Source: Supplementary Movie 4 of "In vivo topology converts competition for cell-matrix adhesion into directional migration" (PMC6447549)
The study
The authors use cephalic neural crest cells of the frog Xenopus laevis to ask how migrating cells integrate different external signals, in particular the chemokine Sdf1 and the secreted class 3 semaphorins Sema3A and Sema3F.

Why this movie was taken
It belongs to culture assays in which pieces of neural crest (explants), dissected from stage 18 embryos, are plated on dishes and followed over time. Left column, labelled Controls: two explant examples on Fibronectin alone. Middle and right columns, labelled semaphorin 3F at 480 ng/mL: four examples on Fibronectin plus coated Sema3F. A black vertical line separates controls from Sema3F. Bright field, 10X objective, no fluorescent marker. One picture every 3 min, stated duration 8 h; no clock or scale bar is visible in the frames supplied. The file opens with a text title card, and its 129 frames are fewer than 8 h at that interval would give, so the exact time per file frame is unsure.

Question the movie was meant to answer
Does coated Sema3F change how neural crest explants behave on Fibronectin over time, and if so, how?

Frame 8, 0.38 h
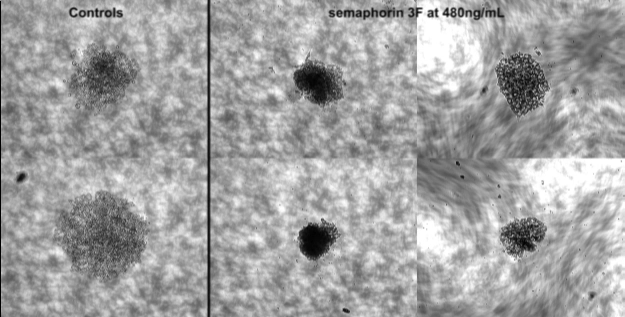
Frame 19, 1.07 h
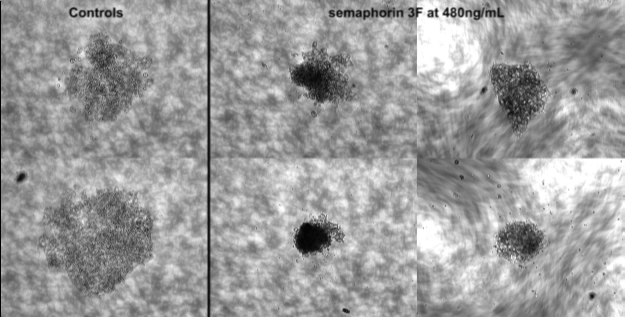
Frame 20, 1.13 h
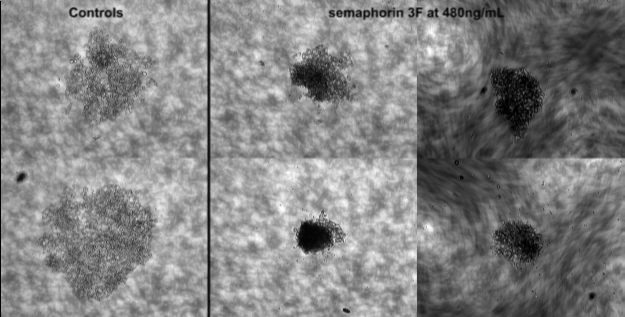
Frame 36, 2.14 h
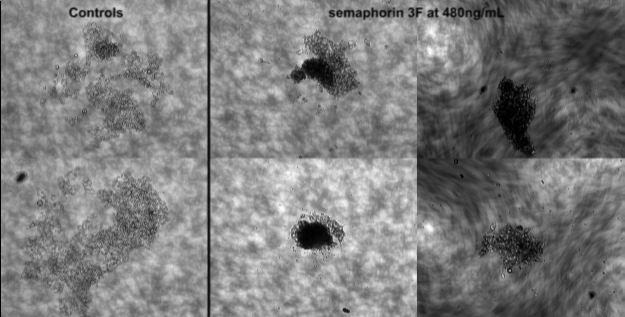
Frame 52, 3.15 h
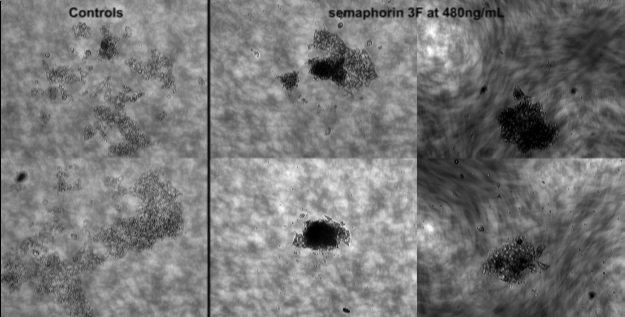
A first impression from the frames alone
One Sema3F mass contracts: its footprint appears to shrink by roughly half while controls expand. Seen: at frame 8 the explant is a broad cobblestone of separately outlined cells. At frame 129 it is a smooth, short oval of similar length but about half the height, with very few cells left outside. The notes compare neighbouring times and report little change in area, so they miss the slow total loss. Inference: the tissue may be actively dewetting, with cells piling up as cortical tension and cohesion beat substrate adhesion. That would be stronger than a failure to spread. The illumination drop at frame 20 makes the mass look darker but should not move a sharp outline. The mass touches the panel edge mid-movie, but not in the last frames.

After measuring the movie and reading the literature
One semaphorin-exposed cell cluster shrinks and darkens
One of four frog neural crest clusters on a Sema3F-coated dish lost about a third of its footprint and grew darker, and two of ten clusters measured on the related protein Sema3A did the same cleanly; whether they really thickened, and why, was not tested.

What is missing comes first. Nothing here measures height, adhesion or tension, so thickening and its cause are inferred. Most explants do not show the effect: clean contraction appears in 1 of 4 on Sema3F and 2 of 10 measured on Sema3A, and in 0 of 3 by eye in Movie 12. The paper's mean Sema3F area rises over 8 h.

Neural crest explants on fibronectin normally flatten and scatter. The first reader proposed that one explant on Sema3F goes backwards to about half its footprint. The contraction is real but smaller. The explant holds about 2200-2300 px until roughly frame 35, then falls to about 1500 px by frames 105-129, a loss of 33-36% that does not depend on threshold. 'Half' comes partly from height, because the mass turns and ends lying sideways. The change at frame 20 is a display rescaling that crushes dark tones, so part of the smooth black look is artificial; the outline is continuous across it and the shrinkage follows. A tail at the panel edge seems to be withdrawn, though some tissue may have left unseen.

Is tissue lost or piled up? The mass becomes darker per area, but its pixels are clipped. Two Sema3A explants without clipping lose 35% and 43% of their area while summed optical density stays within about 10% of the start. This favours redistribution. The measure is weak, however: it rises 16-26% in two explants whose area barely changes. A third Sema3A explant contracts while shedding cells, and one spreads, contracts and re-spreads. One with added Sdf1 also shrinks, but it touches the crop edge throughout, so dependence on semaphorin signalling is untested.

The simplest explanation is loss of grip followed by rounding under ordinary tension. The paper reports that Sema3A weakens adhesion and Mn2+ restores it, and its authors say such explants often detach. This is evidence for Sema3A, not for this Sema3F explant. Active dewetting by raised contraction is not supported: RhoA activity is reported lower on Sema3A.

The nearest known work is the source paper, which describes impaired dispersion and adhesion. A later study with the same coatings again reports failure to disperse, and rounding after partial de-adhesion is known in single cells. What remains new is net area loss with darkening in a minority of individual explants, hidden in published averages. It is a modest new case of a known kind. Per-explant traces from the source data, and z-stacks with and without Mn2+ or ROCK inhibition, would settle it.

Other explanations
1. Cell loss or exit from the panel as main cause (about 0.15). For: edge contact in about half the frames, a few loose cells, and summed darkness too imprecise to exclude moderate loss. Against: area is already down by frames 40-50, when the mask is clear of the edge; the tail looks withdrawn; darkness per area doubles (mean 1.31 to 2.61, clipped).
2. Tilting, rolling or folding of a loose raft seen partly edge-on (about 0.1). For: it rotates and its centroid shifts about 47 px. Against: gradual decline to a stable low plateau. Only a z-stack would decide.
3. Display, focus or threshold artefact (about 0.05). For: offset and clipping at frame 20. Against: area is continuous across it, the fall comes later, thresholds agree, debris stays sharp, and two Sema3A cases have no clipping.
4. Death with condensation (about 0.05, untested). For: darker and smoother. Against: the mass keeps moving and changing shape until late.
Semaphorin specificity is also untested: a Sema3A+Sdf1 explant in Movie 3 also falls in area (0.73) with summed density 0.76, but it touches the crop edge in every frame and cannot be read either way.

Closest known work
Nearest opened: PMC6447549, the source. Same explants; reports impaired spreading, dispersion and adhesion. Left as new: net area loss with darkening in individual explants (3 of 14 measured), which its averages do not display.
PMC8714065 (opened): same coatings (Sema3A 60, Sema3F 480 ng/mL); crest 'unable to disperse', protrusions collapse. The passages read do not report shrinkage; its figures were not viewed.
PMC10165398 (opened): partial de-adhesion triggers ROCK-dependent rounding in single HeLa cells. Same logic; no semaphorin, no explant.
Not opened (abstracts only): PMC8786814, PMC11908352, PMC11378474, PMC12442610 on wetting or dewetting of cell monolayers and spheroids. Theveneau et al. 2013 (N-cadherin in the substrate blocks explant spreading) is known only through the authors' reply.

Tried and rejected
Generic texture mask failed on controls and noisy backgrounds; replaced by per-panel thresholds checked by eye. Thresholds differ between panels, so only changes within a panel are used. Comparing optical density across frame 20 was rejected (offset change). Summed optical density as proof of conserved tissue was rejected: it drifts up to 29% and steps with display jumps in some panels. Movie 2 30 top changes from -8% to -14% with threshold, Movie 3 15 bottom from -13% to +4%, so neither is scored. Middle-column Sema3F cores shrink (upper 1299 to 524, lower 839 to 707) but sheets and clumps leave them, so not repeats. Lower right shows no net change from frame 20 (1526 to 1541, dip to 1218 at frame 65). Movie 12 by eye only; it cannot test reversal by Mn2+ because its Sema3A explants start compact. The two Sema3A 15 ng/mL explants of Movie 2 were not measured.

